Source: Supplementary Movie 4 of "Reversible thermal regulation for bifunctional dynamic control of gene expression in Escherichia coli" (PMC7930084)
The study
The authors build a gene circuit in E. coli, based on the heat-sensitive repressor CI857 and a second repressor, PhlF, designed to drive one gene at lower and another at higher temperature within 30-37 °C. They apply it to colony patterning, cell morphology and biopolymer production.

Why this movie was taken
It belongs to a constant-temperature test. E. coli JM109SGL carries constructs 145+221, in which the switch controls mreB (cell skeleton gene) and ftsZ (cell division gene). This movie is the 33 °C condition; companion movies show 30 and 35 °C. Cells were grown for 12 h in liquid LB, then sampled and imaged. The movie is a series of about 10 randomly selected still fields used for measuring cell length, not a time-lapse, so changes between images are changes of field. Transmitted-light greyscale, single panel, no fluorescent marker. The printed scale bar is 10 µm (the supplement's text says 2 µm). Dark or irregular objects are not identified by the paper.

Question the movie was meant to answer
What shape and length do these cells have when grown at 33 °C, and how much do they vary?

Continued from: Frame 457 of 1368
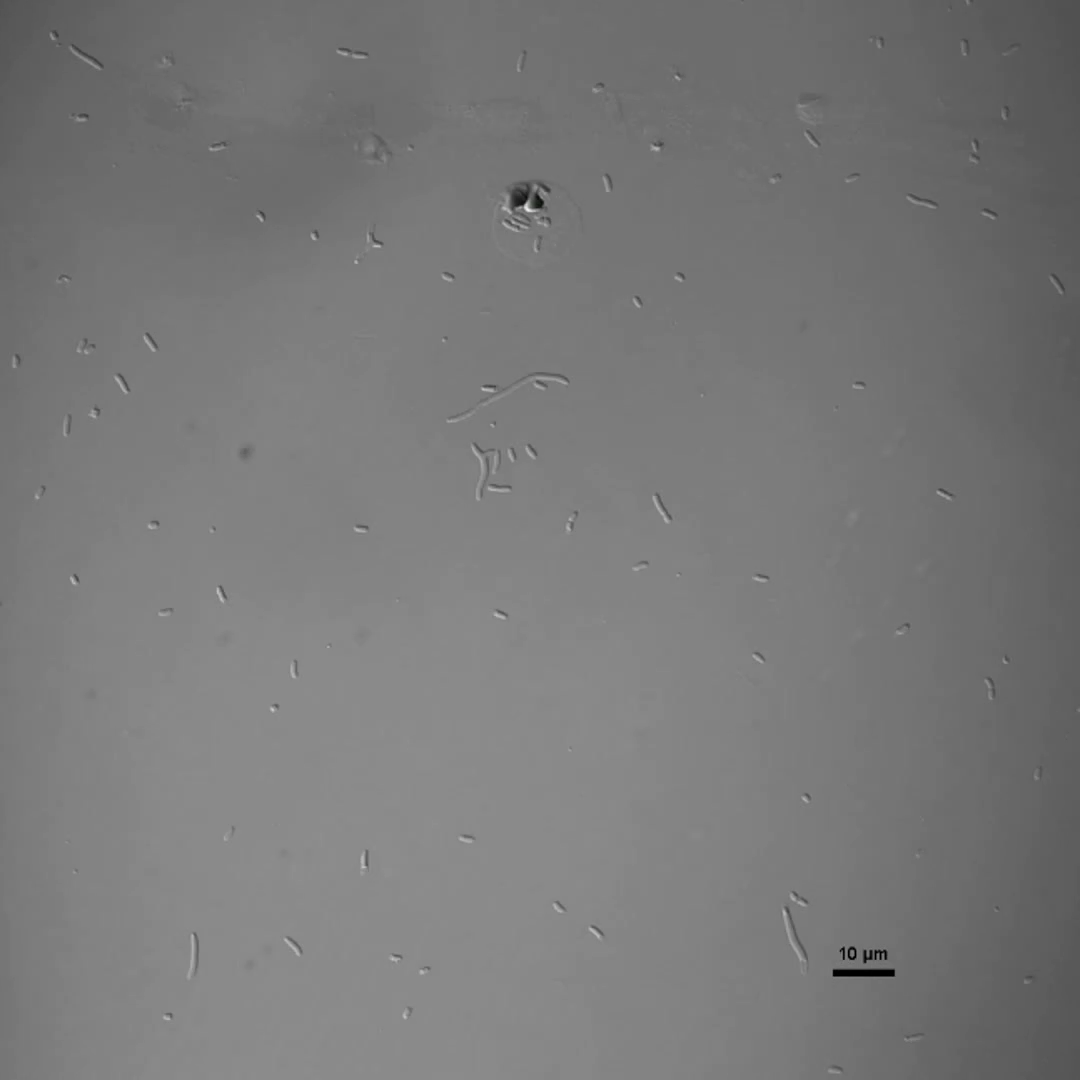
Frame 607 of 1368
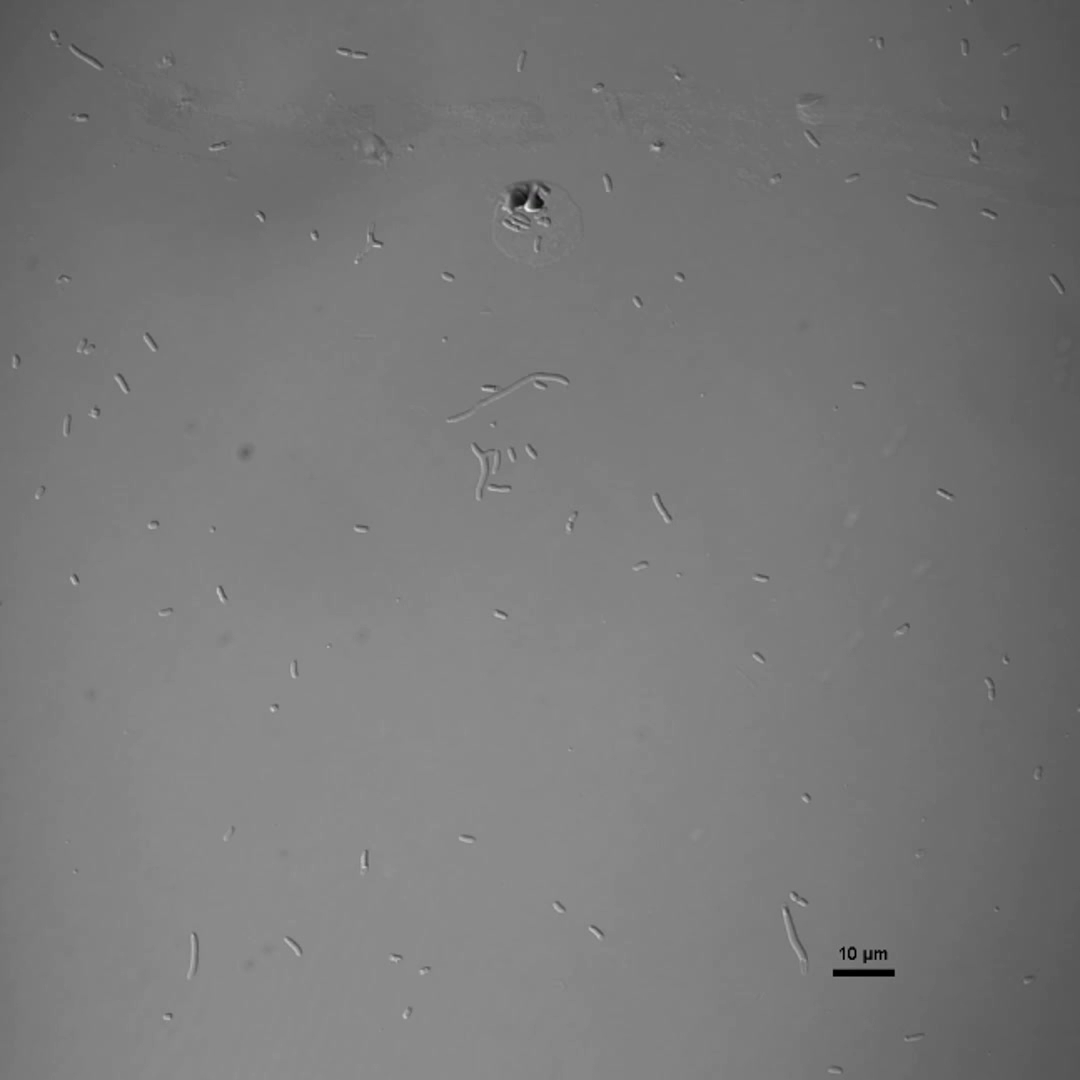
The bacteria show no growth, division or movement here, because this is still the same field of the 33 °C culture and every cell keeps its place and length.

The narrowing about 6 µm from one end of the 21 µm form persists as the image sharpens, so it is a real feature, probably an off-centre constriction or the junction between two cells; the longer part shows no other clear constriction. Septation may therefore be late here and not wholly absent, though a kink cannot be excluded without a membrane label. The short cell of about 3 µm beside the 11 µm rod keeps a deep notch near its middle, consistent with a division site, so division is also proceeding at the normal place and size in neighbours.

The 11 µm rod ends in a pale, low-contrast tip that persists, recalling the faint tip on the long cell two fields back. It could be an end compartment that has lost its contents, cytoplasm drawn back from the pole, or a tip slightly out of focus. Without a membrane label these cannot be separated, and they make the cell's living length slightly uncertain.

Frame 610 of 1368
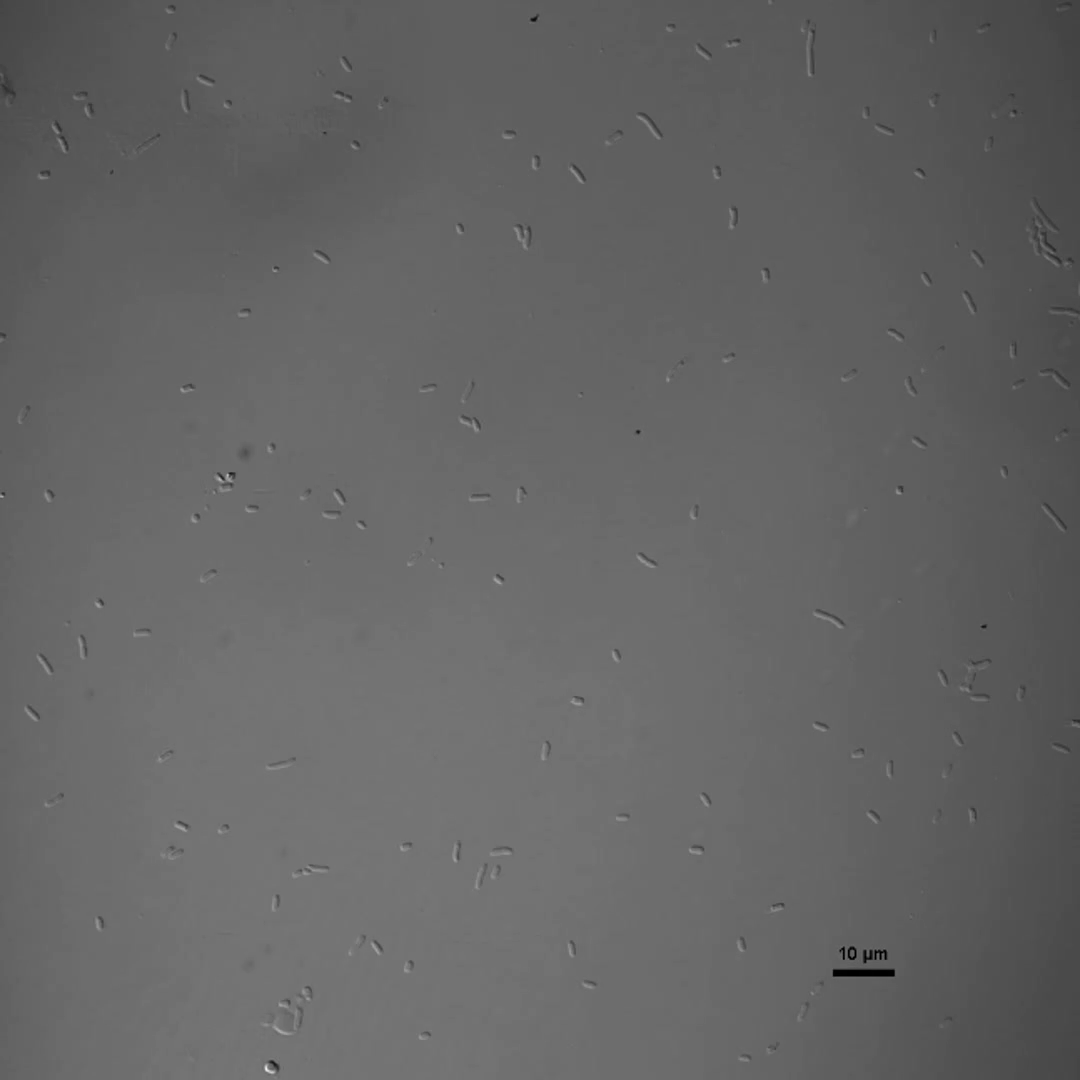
Division appears to keep pace with elongation in nearly every cell of this new 33 °C field, so cells have been replaced and none has split. It holds more than a hundred recognisable cells, mostly rods of about 2-4 µm by the printed bar. Several reach 5-7 µm and the longest clear rod is about 7.5 µm, or about 9 µm if a small pale body at its end belongs to it, with no filament near 20 µm.

Forms that long are therefore rarer than my "regular minority" suggested: three of five fields, one in each. The moderate tail persists, fitting cell-to-cell variation in MreB-FtsZ balance plus ordinary differences in cell-cycle stage.

Several short rods lie end to end, consistent with late division or recent separation, though chance contact is possible. A sharply bent cell of about 6 µm could be one such pair. Some pale, low-contrast rods may be lysed cells or slightly out of focus. A rounded body about 5 µm across, with smaller bodies attached, could be a swollen cell, but a bubble or debris is equally plausible.

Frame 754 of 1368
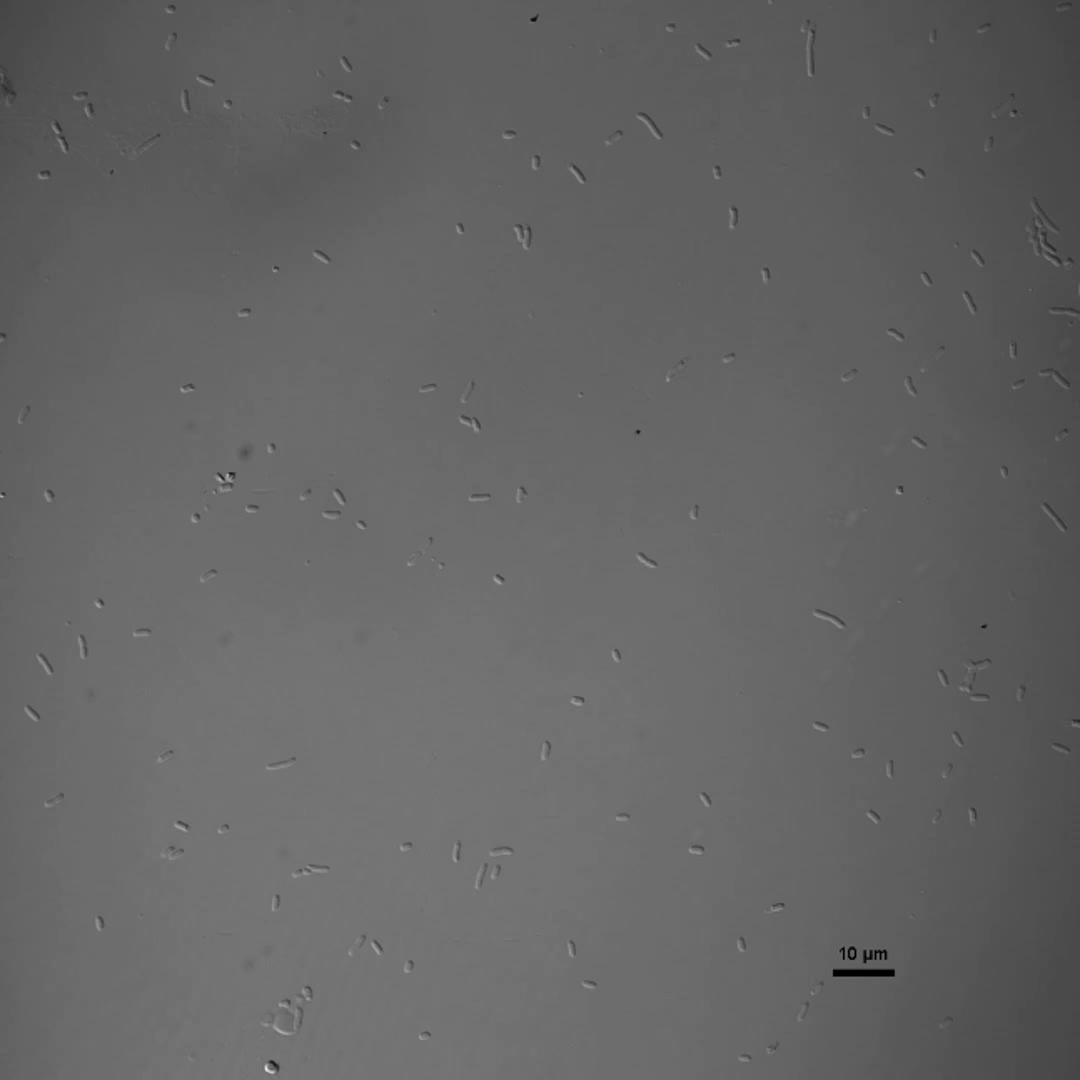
The bacteria show no growth, division or movement here, because this is the same still field of the 33 °C culture and every cell keeps its place and length.

The sharper detail does change my reading of the pale rods, which I suggested might be lysed or out of focus. Nearly all lie along the same diagonal, while rods lying across it stand out strongly. Death would not pick one orientation, so many are probably intact cells made faint by the directional, relief-like optics. A few other rods on that diagonal keep clearly stronger contrast, however, so the palest may still be partly emptied. Including the pale rods leaves the picture of mostly short, dividing rods of about 2-5 µm with a modest long tail; one near a smudged patch may reach 6-7 µm, though its end is unclear.

The longest clear rod, about 7.5 µm, keeps the pale body at its tip and a slight indentation nearer that end, which could be an early, off-centre division site; it shows no deep constriction.

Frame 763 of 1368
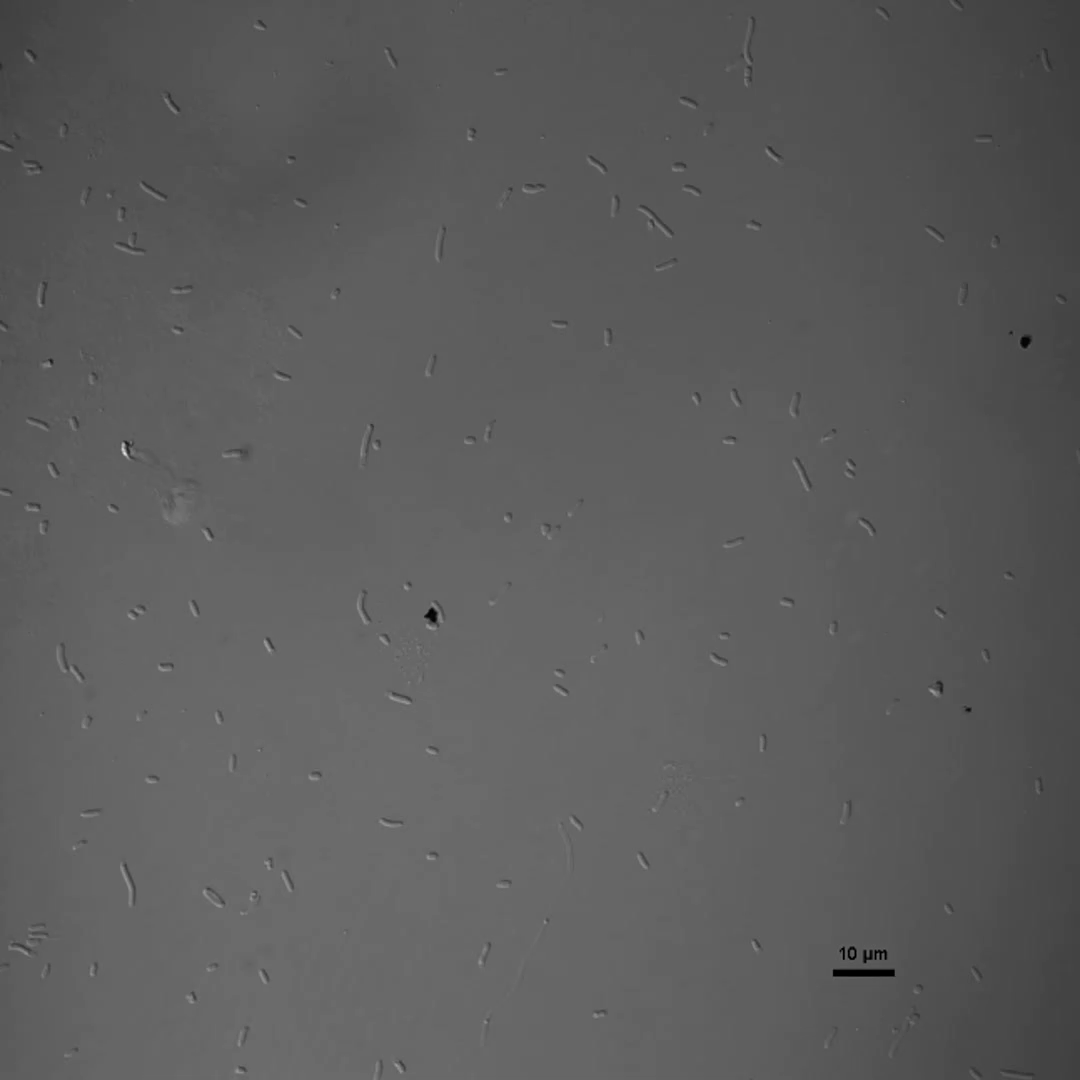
Division again keeps up with elongation in most cells of this new 33 °C field, so the population has been replaced and has not grown. Most of its more than a hundred cells are rods of about 2-4 µm by the printed bar, and several reach 5-8 µm. The longest well-defined form, about 11 µm, has a break near one end, so it is more likely a curved cell of about 8 µm with a short, segmented cell of about 3.5 µm in line with it, perhaps still dividing, than one filament.

A very faint thread of about 20 µm could be an emptied filament, but it looks thinner than the rods and may be debris. A pale, curved form of about 9 µm lies at an angle where other rods stand out strongly. Optical orientation therefore does not explain every pale cell, and this one may be a lysed ghost. One roughly 4 µm cell looks wider than its neighbours, suggesting local loss of width control, or two cells side by side.

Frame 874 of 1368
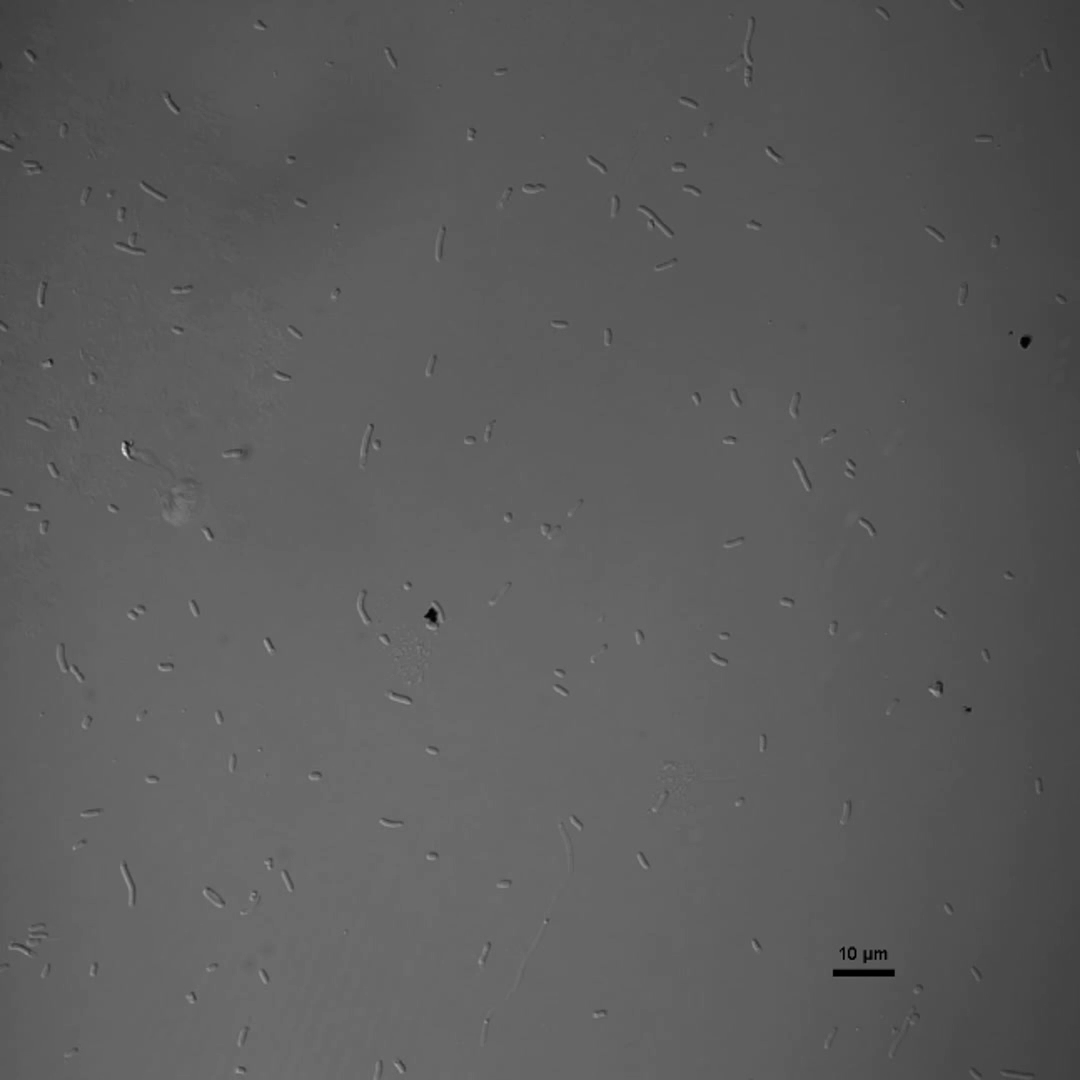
The bacteria show no growth, division or movement here, because this is the same still field of the 33 °C culture and every cell keeps its place and length.

As the compressed image sharpens, several isolated pairs of dots resolve into pale, thin rods with a dense spot at one or both ends. They are fainter than some similarly tilted rods, so optical orientation alone is a poor explanation; they may be lysed or partly emptied cells with material left at the poles, though cells slightly out of focus remain possible.

The faint thread is also more continuous, carries a dense spot partway along, and runs into the line of the pale, curved form at one end. Together they would span about 33 µm, or about 40 µm with a short pale rod, also carrying a dense spot, that lies in line beyond the other end. This curved, spotted form fits a dead filament that kept elongating without dividing before losing its contents, and makes debris less likely than I suggested, but the joins are too weak to be sure. If so, counting only high-contrast cells would miss the longest ones.

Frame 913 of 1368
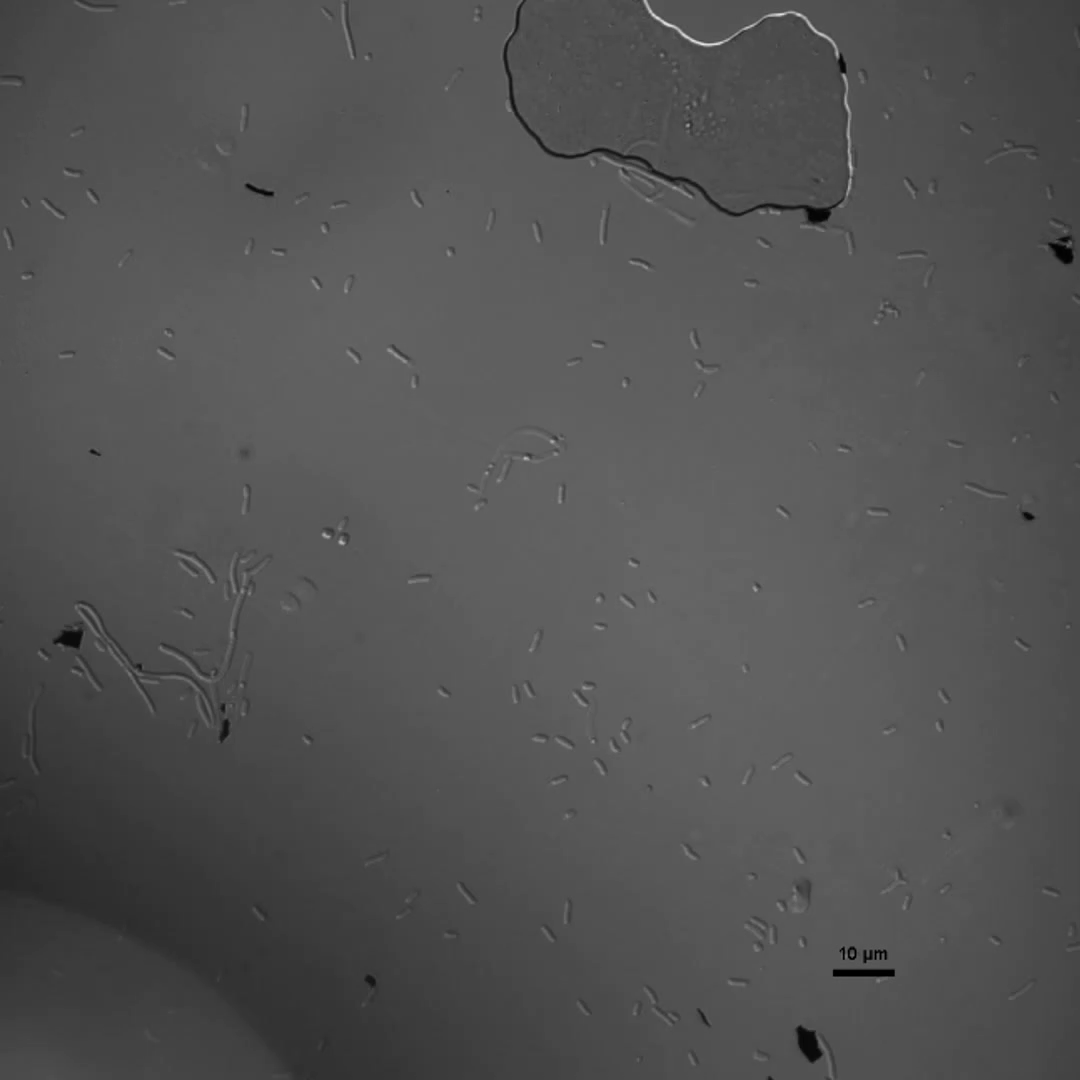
Failed or delayed division now appears in several cells of one 33 °C field, a new sample in which more than a hundred rods, mostly about 2-4 µm by the printed bar, still indicate regular division. A tangle holds several filaments: two run side by side, one about 21 µm and the other about 30 µm along its path if it is unbroken where a dark speck touches it, and neither shows a clear constriction. A third, bent stretch carries a dense spot partway along, which could be a division site or the join between two cells. A separate cell nearby is about 13 µm, and more long cells lie along the edge of a large pocket, probably trapped air or liquid.

Filaments are therefore patchy, not the roughly one per field I counted earlier. Long cells may tangle or be swept together during mounting, or be related cells that inherited a similar MreB-FtsZ imbalance; this still image cannot decide. The tangle's forks look more like cells crossing or lying side by side than true branches, and hidden ends make its lengths uncertain. Its filaments remain about as wide as the short rods, again fitting side-wall control outlasting division.

A pale, curved thread with dense spots, near the middle of the field, recalls the possible emptied filament in the previous sample.

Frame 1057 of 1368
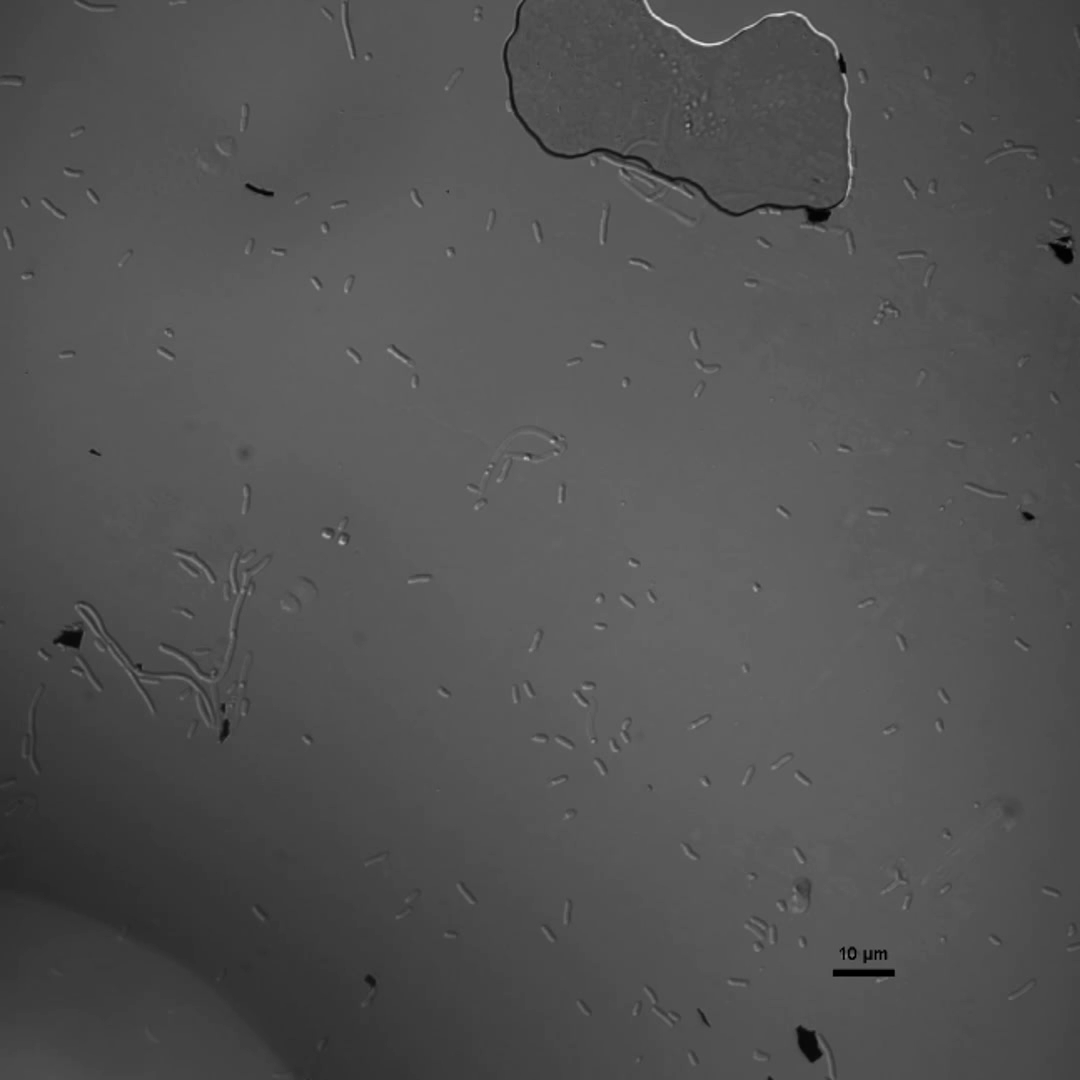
The bacteria show no growth, division or movement here, because this is the same still field of the 33 °C culture and every cell keeps its place and length.

The two long filaments lying side by side in the tangle still show no clear constriction as the compressed image sharpens, so deep septa are unlikely along their visible stretches, although thin septa and those hidden at crossings could escape this unlabelled view. The third, bent stretch keeps its dense spot, about 6 µm from its upper join, so that one may be dividing or may be two cells end to end. Many separate rods of about 2-4 µm still lie around them, so the division failure appears limited to a subset of cells.

The pale, curved thread near the middle keeps a continuous outer arc, and its dense spots stay in place. That fits a filament that lysed or partly emptied, leaving its envelope and some condensed contents, but several pale cells lying end to end could look the same. If it is a dead filament, failed division may sometimes be followed by death; in other work, FtsZ-starved E. coli filaments lose membrane integrity and viability (PMC5061873), though this image cannot show that one caused the other.

